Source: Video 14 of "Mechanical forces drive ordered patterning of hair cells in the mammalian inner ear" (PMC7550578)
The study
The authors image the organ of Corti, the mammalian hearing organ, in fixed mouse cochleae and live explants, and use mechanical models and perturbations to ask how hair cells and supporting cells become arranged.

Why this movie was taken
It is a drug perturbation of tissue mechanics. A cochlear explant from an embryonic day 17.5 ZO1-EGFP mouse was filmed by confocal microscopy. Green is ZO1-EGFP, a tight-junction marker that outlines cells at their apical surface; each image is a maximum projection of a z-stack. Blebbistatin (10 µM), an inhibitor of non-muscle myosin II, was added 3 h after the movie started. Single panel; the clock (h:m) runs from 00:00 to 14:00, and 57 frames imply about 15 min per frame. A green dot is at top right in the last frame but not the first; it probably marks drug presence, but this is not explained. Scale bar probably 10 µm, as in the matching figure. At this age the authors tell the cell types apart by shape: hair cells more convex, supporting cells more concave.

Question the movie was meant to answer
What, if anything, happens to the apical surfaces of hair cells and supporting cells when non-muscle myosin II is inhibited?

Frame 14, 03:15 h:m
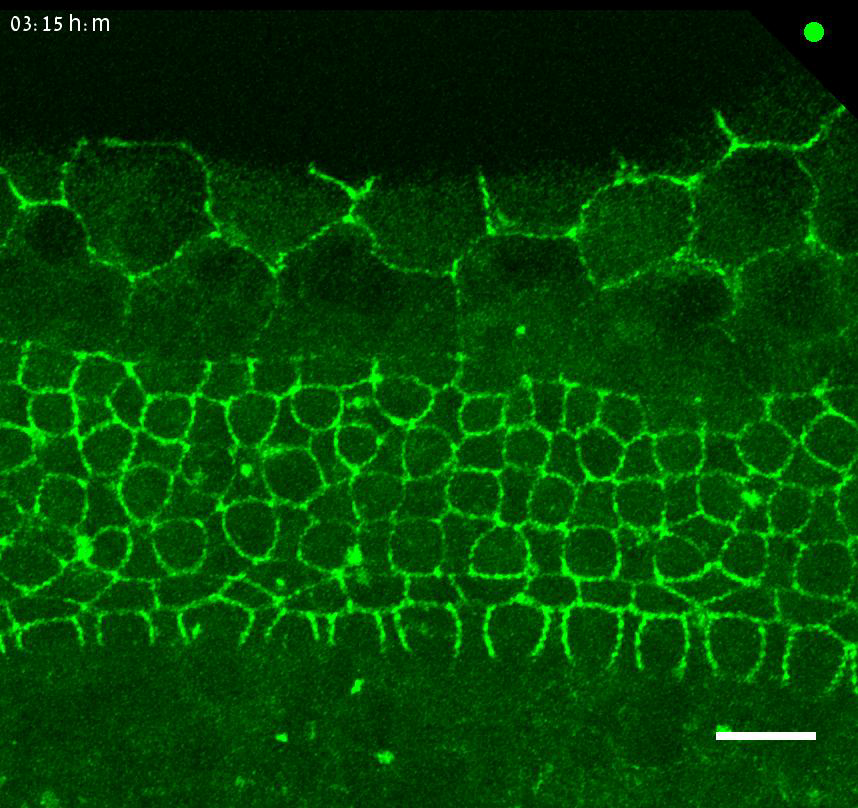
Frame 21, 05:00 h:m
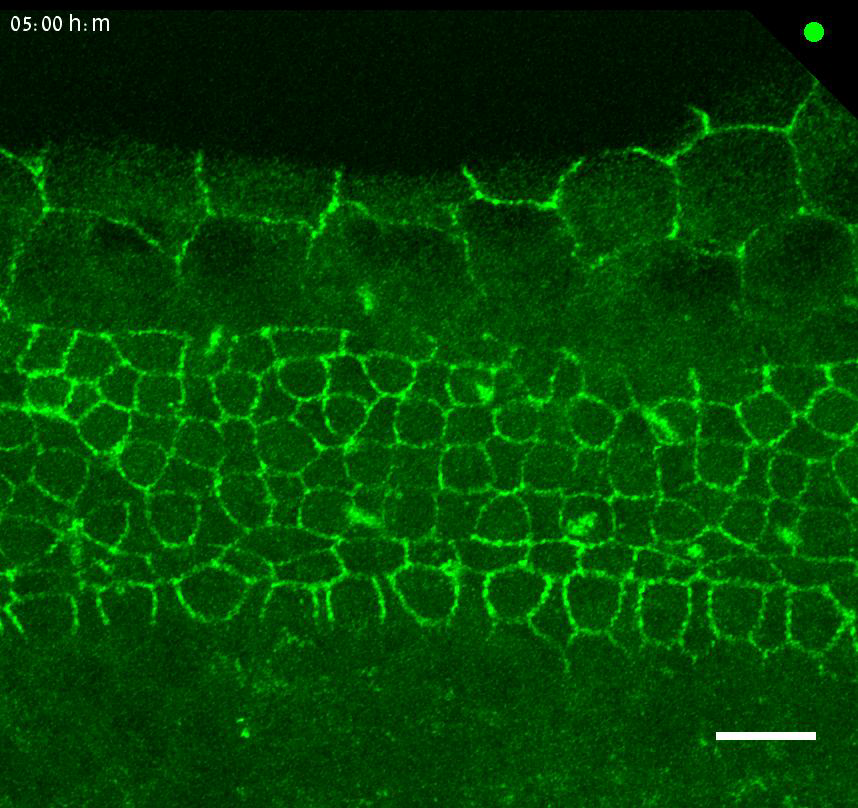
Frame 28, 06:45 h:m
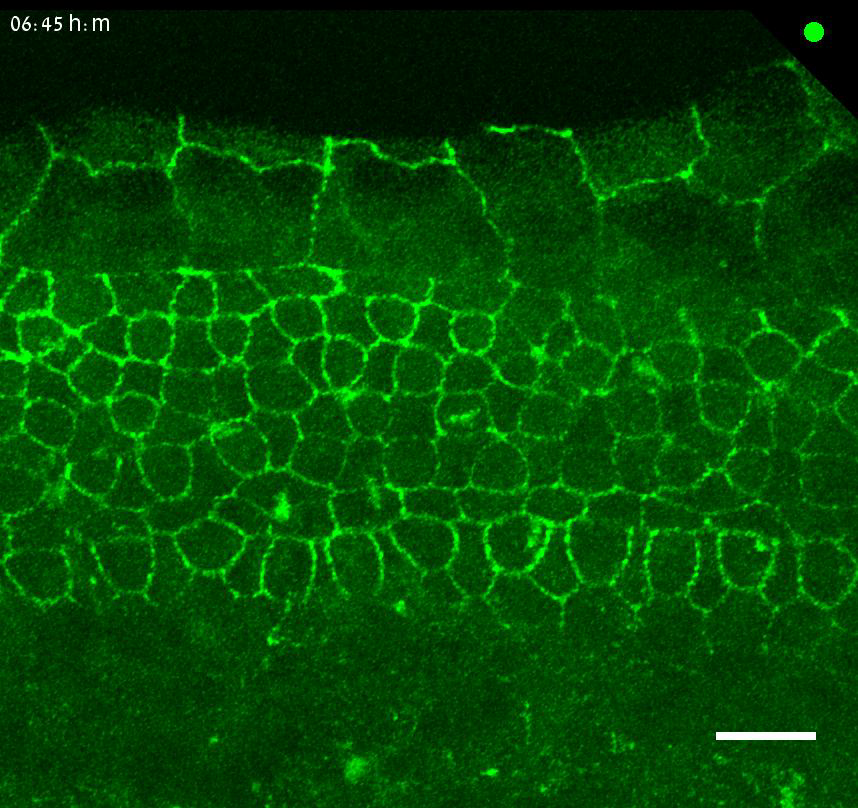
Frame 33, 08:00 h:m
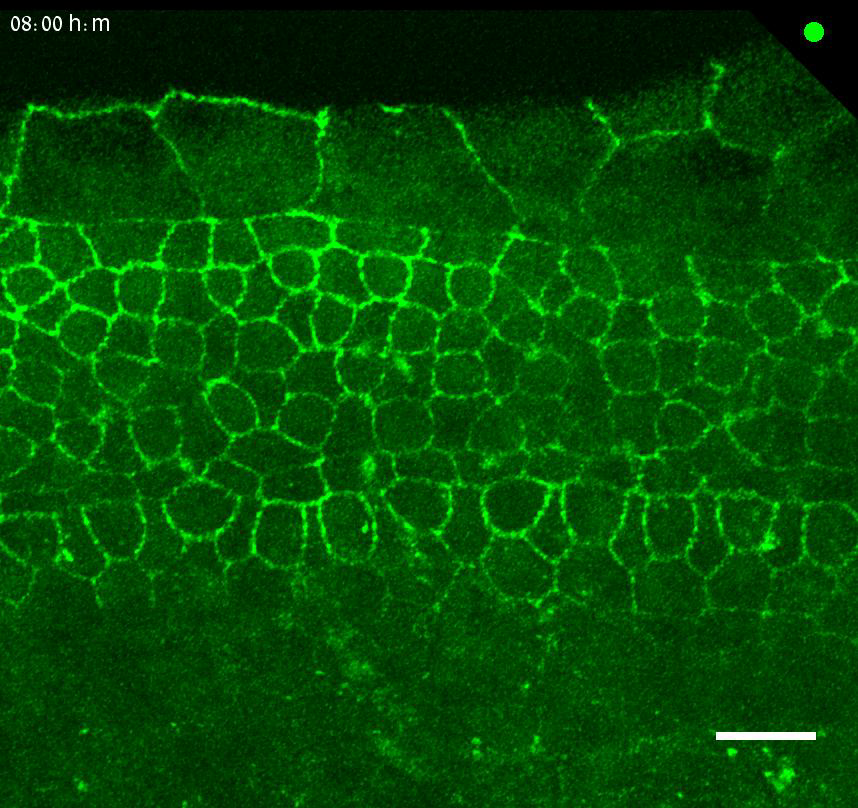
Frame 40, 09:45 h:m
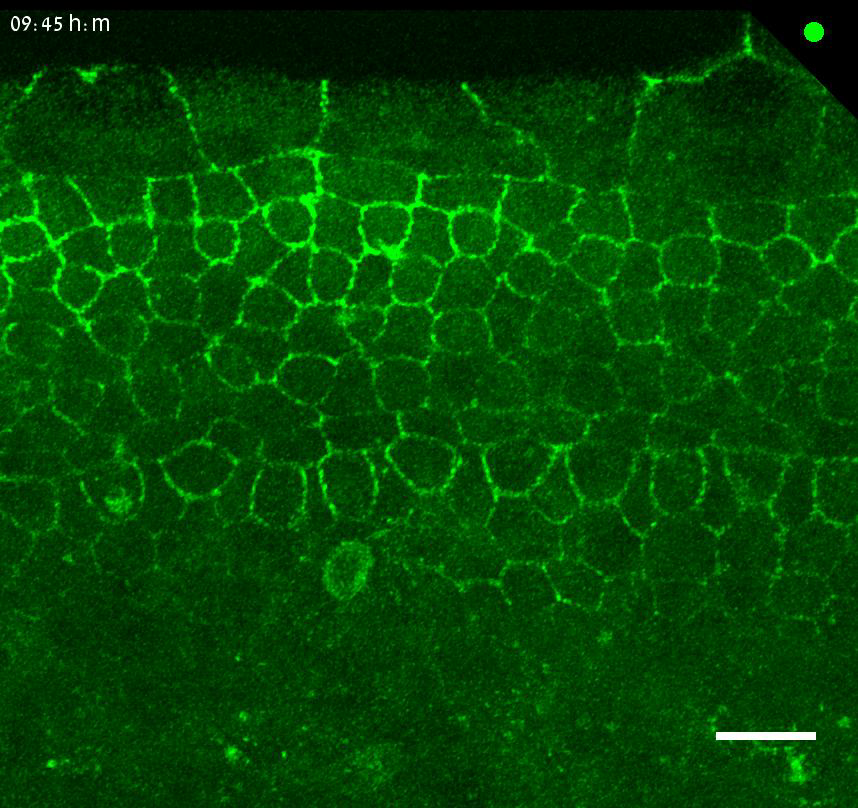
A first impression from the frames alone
Supporting cells expand for hours before hair cells shrink, and neither change levels off. Seen: supporting cells in a followed patch broaden from about 06:45 while hair cell area holds. Clear hair cell shrinkage appears only between about 09:15 and 14:00, and the hair cell share is still falling at the end (about 35% to 31% in the last 45 min). Known: loss of myosin II tension at a junction usually shows mechanically within minutes to tens of minutes. Inference: a change this slow and two-phased is hard to explain by elastic relaxation alone. Supporting cells may slowly add or flatten apical surface once restraint is lost, with hair cells then rounding or being squeezed in a second step. The late step could also be phototoxicity, since blue light can inactivate blebbistatin and make it toxic, and ZO1-EGFP is normally excited with blue light.

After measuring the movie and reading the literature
Supporting cells spread while many hair cells shrink
In one developing mouse hearing-organ explant, the space taken by supporting cells more than doubled over the 11 hours after a myosin II blocker was added, while hair cells stopped growing early and 20 of the 32 followed ended more than a tenth smaller.

What cannot be tested comes first. There is one drug movie and no vehicle, the tissue was re-positioned as drug was added, and no supporting cell (SC) was outlined singly. SC area here is what remains of a patch after subtracting tracked hair cells (HCs). Myosin II loss as the cause, and any mechanism, are inferred.

The core of the observation is seen. SC area per HC rises from 17.5 to 39.8 um2, while mean HC area stays near 20 um2 to about 09:30 and ends at 17. At the end 20 of 32 HCs are more than 10% smaller, 5 of 32 larger and 7 little changed. HC share falls from 0.54 to 0.29. Blur and dimming do not reproduce this, and de-tilting would not shrink HCs equally in both directions while the patch widens about 40% radially. The steepest HC loss, after 12:45, coincides with signal recovery and may be partly focal.

The timing in the report needs correcting. SC slope rises almost threefold in the first hours, with a fitted break at 04:15, not 06:45. HCs had been growing; growth stopped, and by 05:00-05:30 10 of 32 were more than 10% smaller and none larger. In untreated Movie 2 HCs and SCs grow in proportion for 9.75 h.

Several measurements pull the other way. The best single break in the HC series is 09:30; HCs regain slightly at 06:00-08:30, partly through one bad contour (cell 10); 7 of 32 are larger at 09:00-09:30. A quadratic fits as well as a break, so two phases are neither required nor excluded. Untreated Movie 5, only three HC equivalents, loses a little HC share. HC rows differ: after 09:15, 8 of 10 medial, 4 of 12 middle and 4 of 9 lateral cells lose more than 10%, but I ran no test of this, and the lateral row also dips early.

The likeliest account is gradual SC spreading with early arrest of HC growth and uneven HC loss (0.6). Slowness does not prove surface addition, since drag or slow drug action would do. Late phototoxicity stays open: 488 nm excitation, and blebbistatin photoconverts below 500 nm.

The paper already reports the relative SC increase, and Fig 5d shows the slow ratio decline from the first post-drug point over three experiments, with steps that shrink by 12 h. Its simulation plateaus. What remains is a one-explant decomposition of a published ratio, of modest interest.

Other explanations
(a) Two separate phases, SC spreading then HC shrinkage. FOR: mean HC flat at 05:00-09:30 then falling; best single break 09:30. AGAINST: a quadratic fits as well; 10 of 32 HCs are already >10% smaller at 05:00-05:30; part of the later plateau is the cell 10 error. 0.15.
(b) Late photo- or cytotoxicity. FOR: 488 nm excitation; light below 500 nm photoconverts blebbistatin with ROS, and it is cytotoxic in long dark exposure (PMC4886532); bright round bodies in supplied frames 09:30-12:15. AGAINST: the mean of 4 IHCs rises (28.8 to 33.8 um2) and junction outlines are continuous at 14:00. Neither tests viability. 0.3 that it contributes to the late fall.
(c) Explant spreading, ageing, or the handling at 03:00. FOR: HC and SC areas grow in untreated Movies 2 and 5; Movie 5 share dips; the published control ratio drops at 12 h. AGAINST: Movie 2 share is flat for 9.75 h; the published controls show no comparable steady fall. 0.15 as main cause of the share change.
(d) Focus or segmentation as the main cause. AGAINST: blur, dimming and aspect checks. 0.1; more likely as a partial contributor after 12:45.
(e) Elastic relaxation within minutes. AGAINST: 11 h of change. But slow drug action or viscous drag would also be slow, so apical surface addition is not shown.

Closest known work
Nearest: PMC7550578 (opened, the source): same experiment, same slow ratio decline over n = 3. Left as new: splitting the ratio into HC and SC area, the early stop of HC growth, the uneven HC response, the radial widening and hours 12-14, all in one explant. PMC12133660 (opened): 10 uM blebbistatin softens bullfrog hair bundles within 60 min, reversibly; its abstract says NM2 and MLCK regulate the shape of HC apical surfaces in rodents; no SC/HC area course in the passages read. PMC4886532 (opened): blebbistatin photo- and cytotoxicity, not inner ear. PMC7025583, PMC9114303, PMC4400594: search abstracts only. From memory, untested: Ebrahim et al. 2013 on NMII belts in organ of Corti with blebbistatin enlarging apical perimeters; search 35 did not return it, so novelty of the SC part is doubtful.

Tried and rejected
Watershed over-segmented dim frames, replaced by contour tracking. First backward tracking used a wrong 13-to-14 shift, redone. Cells 6, 14, 24, 34 and IHC 35 left out (doubtful, edge or lost); 19, 30, 31 masked in dim frames. Cell 10's bad contours were noticed too late to re-run; their effect is estimated, not recomputed. Rejected: SC onset at 06:45; a needed two-step HC model; de-tilting; my earlier claim that the lateral row hardly changes until the end (it dips about 10% by 05:00). Movie 1 could not be viewed; Movie 5 lost its patch edge after frame 15.

